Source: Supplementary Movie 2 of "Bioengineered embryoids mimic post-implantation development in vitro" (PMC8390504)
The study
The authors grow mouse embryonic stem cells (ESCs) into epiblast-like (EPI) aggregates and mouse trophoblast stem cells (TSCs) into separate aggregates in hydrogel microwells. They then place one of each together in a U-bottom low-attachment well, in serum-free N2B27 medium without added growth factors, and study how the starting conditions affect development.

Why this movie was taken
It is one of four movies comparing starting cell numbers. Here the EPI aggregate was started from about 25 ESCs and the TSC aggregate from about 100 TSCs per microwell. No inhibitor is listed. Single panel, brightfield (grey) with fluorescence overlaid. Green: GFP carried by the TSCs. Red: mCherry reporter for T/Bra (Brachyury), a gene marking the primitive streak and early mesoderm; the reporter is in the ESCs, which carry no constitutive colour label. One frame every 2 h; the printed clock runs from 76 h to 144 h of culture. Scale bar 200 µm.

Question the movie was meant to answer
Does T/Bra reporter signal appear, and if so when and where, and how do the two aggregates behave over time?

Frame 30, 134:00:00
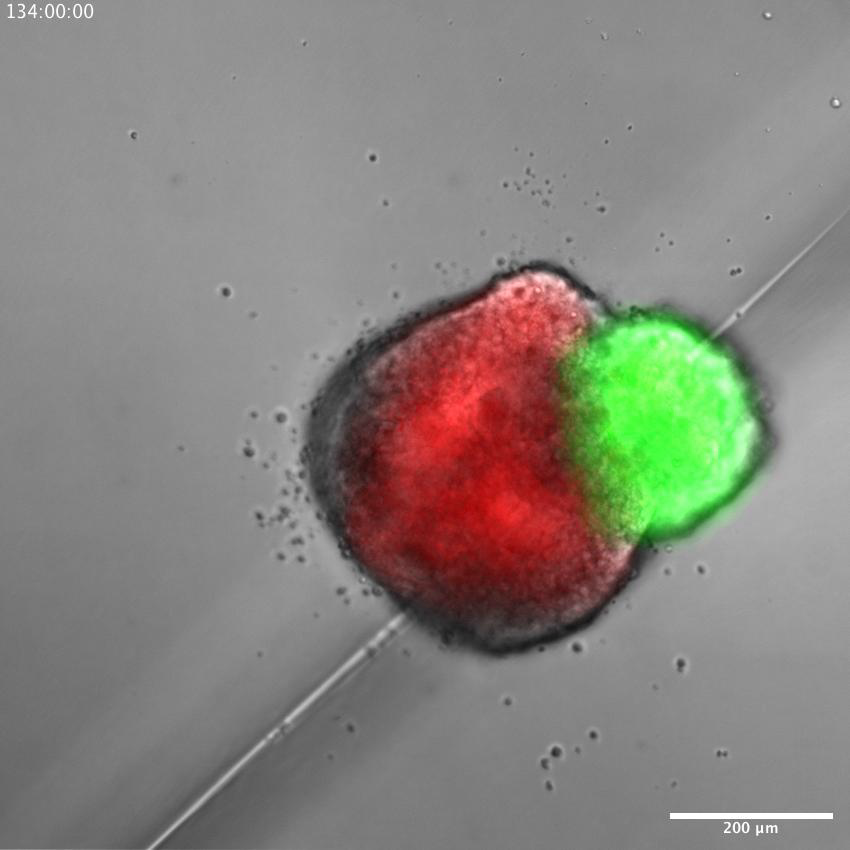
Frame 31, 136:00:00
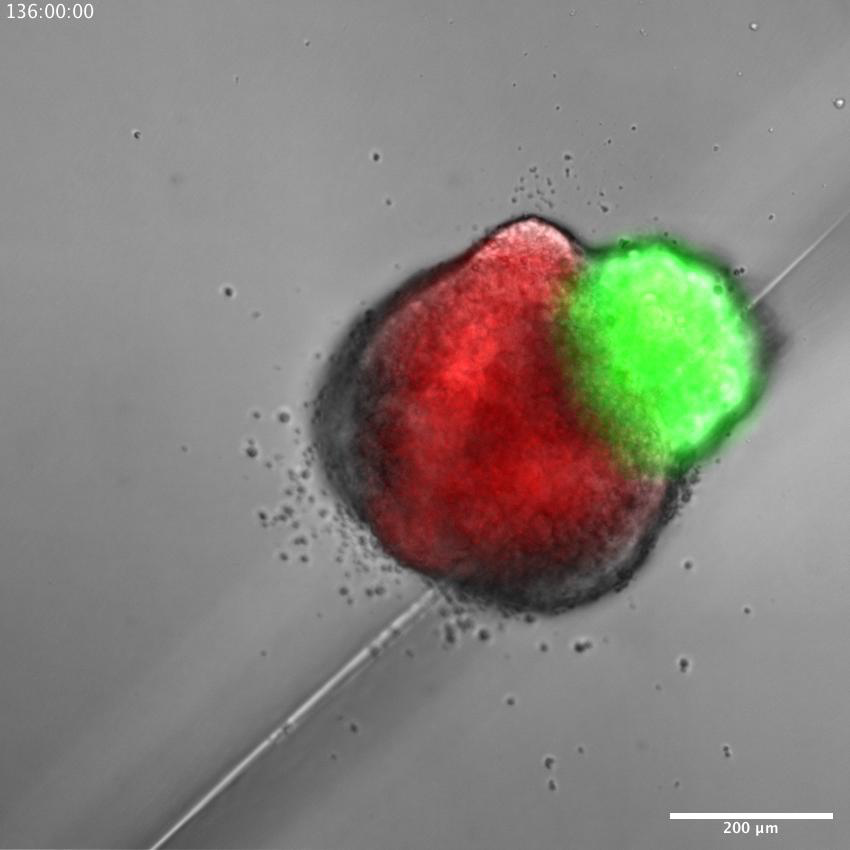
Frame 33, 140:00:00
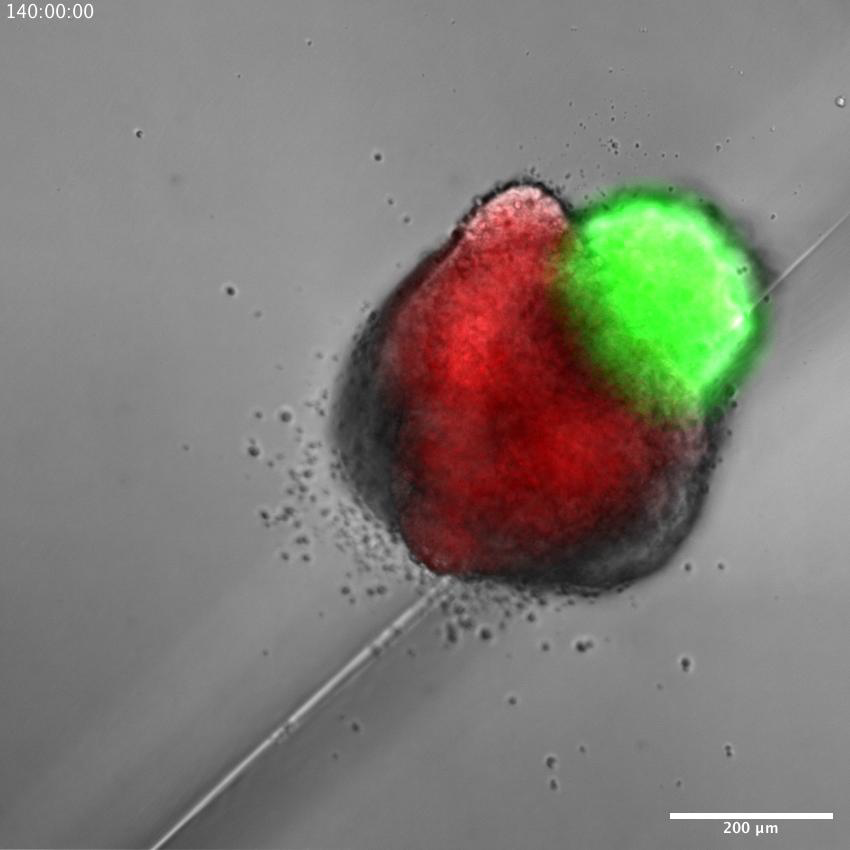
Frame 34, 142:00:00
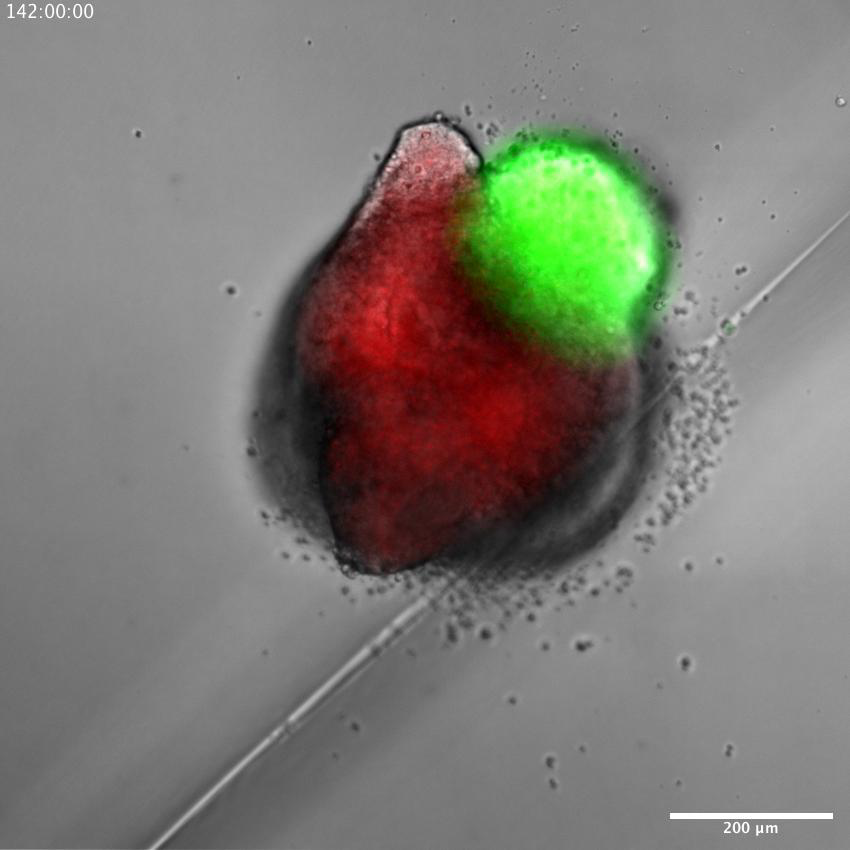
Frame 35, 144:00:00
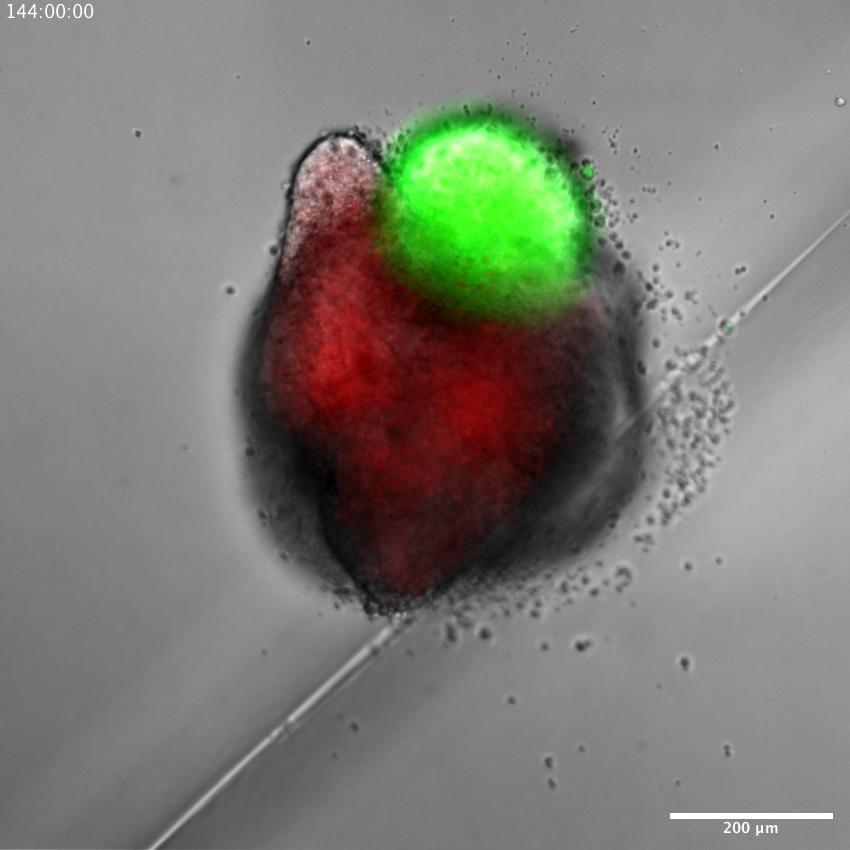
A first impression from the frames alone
Translucent, reporter-poor flanks swell late, possibly as fluid-filled or thin-walled tissue. Frames: from 134-136 h smooth reporter-poor zones widen on both flanks of a tapering T/Bra-positive core. At 142-144 h a mark on the well floor and curved streaks show through one of them, and it reaches up beside the TSCs. Inference: this suggests a thin epithelium around fluid, or a partial envelope around the core, rather than dense mesoderm. Endoderm-, amnion- or extraembryonic-mesoderm-like tissue are guesses. The background mentions no such compartment.

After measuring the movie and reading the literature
Brachyury-poor tissue expands around a shrinking core
In the last day of this one movie the embryo-like half grows lobes lacking the Brachyury reporter on both sides of a shrinking labelled core; the growth is real and recurs in the one sibling movie from the same small starting size, but whether the glassy-looking lobes are hollow is untested and their look is confounded by a change of focus.

No optical section, dextran or marker stain exists for this embryoid, so whether its flanks are hollow, and what they are, is untested.

What is seen is growth. At 120 h nearly the whole small epiblast-like aggregate carries the Brachyury reporter. By 144 h its projected area has risen from 87k to 198k um2 while the trophoblast partner stays near 49k. The reporter-poor share rises from 0.20 to 0.56, judged against each frame's own brightness, and the labelled core dims and tapers.

Two details need correcting. The rise is under way from 120-122 h. What changes at 134 h is focus: the well-floor scratch becomes about three times sharper in one frame, debris sharpens and trophoblast cells blur. Smooth flanks beside a crisp core are expected if the flanks lie above the new focal plane, although flank texture was already falling before it. The flanks pass more light than the core (0.28 against 0.12 at 144 h) but less than the compact aggregate did at 84-112 h (0.40-0.49), with thickness uncorrected. The scratch shows through the thin right rim, yet traces also appear beneath core and trophoblast edge in frame 33. With an inverted objective (inferred), a floor scratch lies in front of the tissue, so it is weak evidence of clarity.

Among five other movies, one repeats the sequence: 25 ESC/25 TSC, the only other small-aggregate movie, goes from 0.06 to 0.60 reporter-poor. Its flanks are granular, in focus and dark, but also slightly clearer than their core. The four 100-ESC movies never pass through near-total Brachyury; Movie 5, epithelialized, later surrounds a red core with reporter-poor tissue. A clearly glassy bulge appears in none of the five. The non-epithelialized movie was not opened.

The paper covers the main event in a related condition. Figure 4b shows reporter-poor lobes beside a Brachyury core in non-epithelialized embryoids at 144 and 168 h, and Figure 4e and the text report the shrinking domain. Figure 4h shows mostly filled tissue with a large SOX17 region, and Figure 5 places gut and cardiac fates mainly there. All that is from 100/100 aggregates; Figure 2 gives no 144 h image for 25/100.

A cavity remains possible. Late frames show nested contours and bright streaks, 25-ESC aggregates start with several small cavities, and cystic ES-cell aggregates are known. I read the movie as ordinary late differentiation, about 65% likely, with a cavity or envelope the main rival.

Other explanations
1) Thin epithelium around fluid, or partial envelope. For: nested contours, smooth outer wall, scratch through the rim; texture falling before the refocus; 25-ESC aggregates have multiple F-actin-lined cavities at 72 h (Fig. 1f); gut, endothelium and cardiac clusters exist. Against: transmission below that of the earlier EPI and falling, 0 of 5 other movies clearly glassy, refocus at 134 h. Missing test: sections, dextran or puncture. About 25%.
2) Purely optical, no real flank tissue. Against: area and reporter-poor share rise before, across and after the refocus and in Movie 1. About 3%.
3) Rotation exposing an existing reporter-poor side as main cause. For: orientation changes, and area jumps from 158k to 185k in 2 h at 142 h. Against: monotonic trend over 24 h in both small-EPI movies. About 7%; it probably contributes.
4) Amnion- or extraembryonic-mesoderm-like tissue is an identity for 1, not a separate cause: untestable here; no such cluster is labelled in Fig. 5.

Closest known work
Nearest: PMC8390504 (opened), same system: shrinking T/Bra domain and reporter-poor lobes in non-epithelialized 100/100 embryoids. Left as new: only the 120-144 h time course for small EPI aggregates and the smooth, relatively clear look of the flanks in one embryoid.
PMC9033300 (opened, selected passages): gastruloids with E-cadherin/SOX17 endoderm-like cells surrounded by T-Bra cells; there T-Bra is outside, and no fluid bulge appeared in those passages.
PMC4454777 (opened, abstract passages): cystic embryoid bodies from mouse ES cells express embryonic endoderm markers, so cystic ES-cell structures are known; no TSC partner or T reporter.
PMC9189523 and PMC9534490 (not opened, search abstracts only): ESC plus XEN gastruloids with neural epithelia; ESC-derived epiblast cavity covered by endoderm.

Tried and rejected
My first version called folder other8 the non-epithelialized Movie 6; the file is MOESM7, the epithelialized Movie 5. That supporting claim is withdrawn, and Movie 6 remains unopened because all five openings were used. A first measurement of that movie returned nothing and was rerun on a subset at half resolution; its contour takes in some debris at frames 16-22. Absolute-threshold segmentation leaked into the scratch band and was replaced. Scratch gain along its length did not discriminate tissues. Flank discs other than the one at frame 35 upper right were poorly placed in a check and not used. Transmission is not thickness-corrected and overlay colour may affect it. Movie 1's flank transmission was 0.23-0.35 at 136-142 h and 0.17 at 144 h, again slightly above its core (0.31 to 0.11), so being clearer than the core is not unique to this movie. Textures are not compared across movies because focus differs.

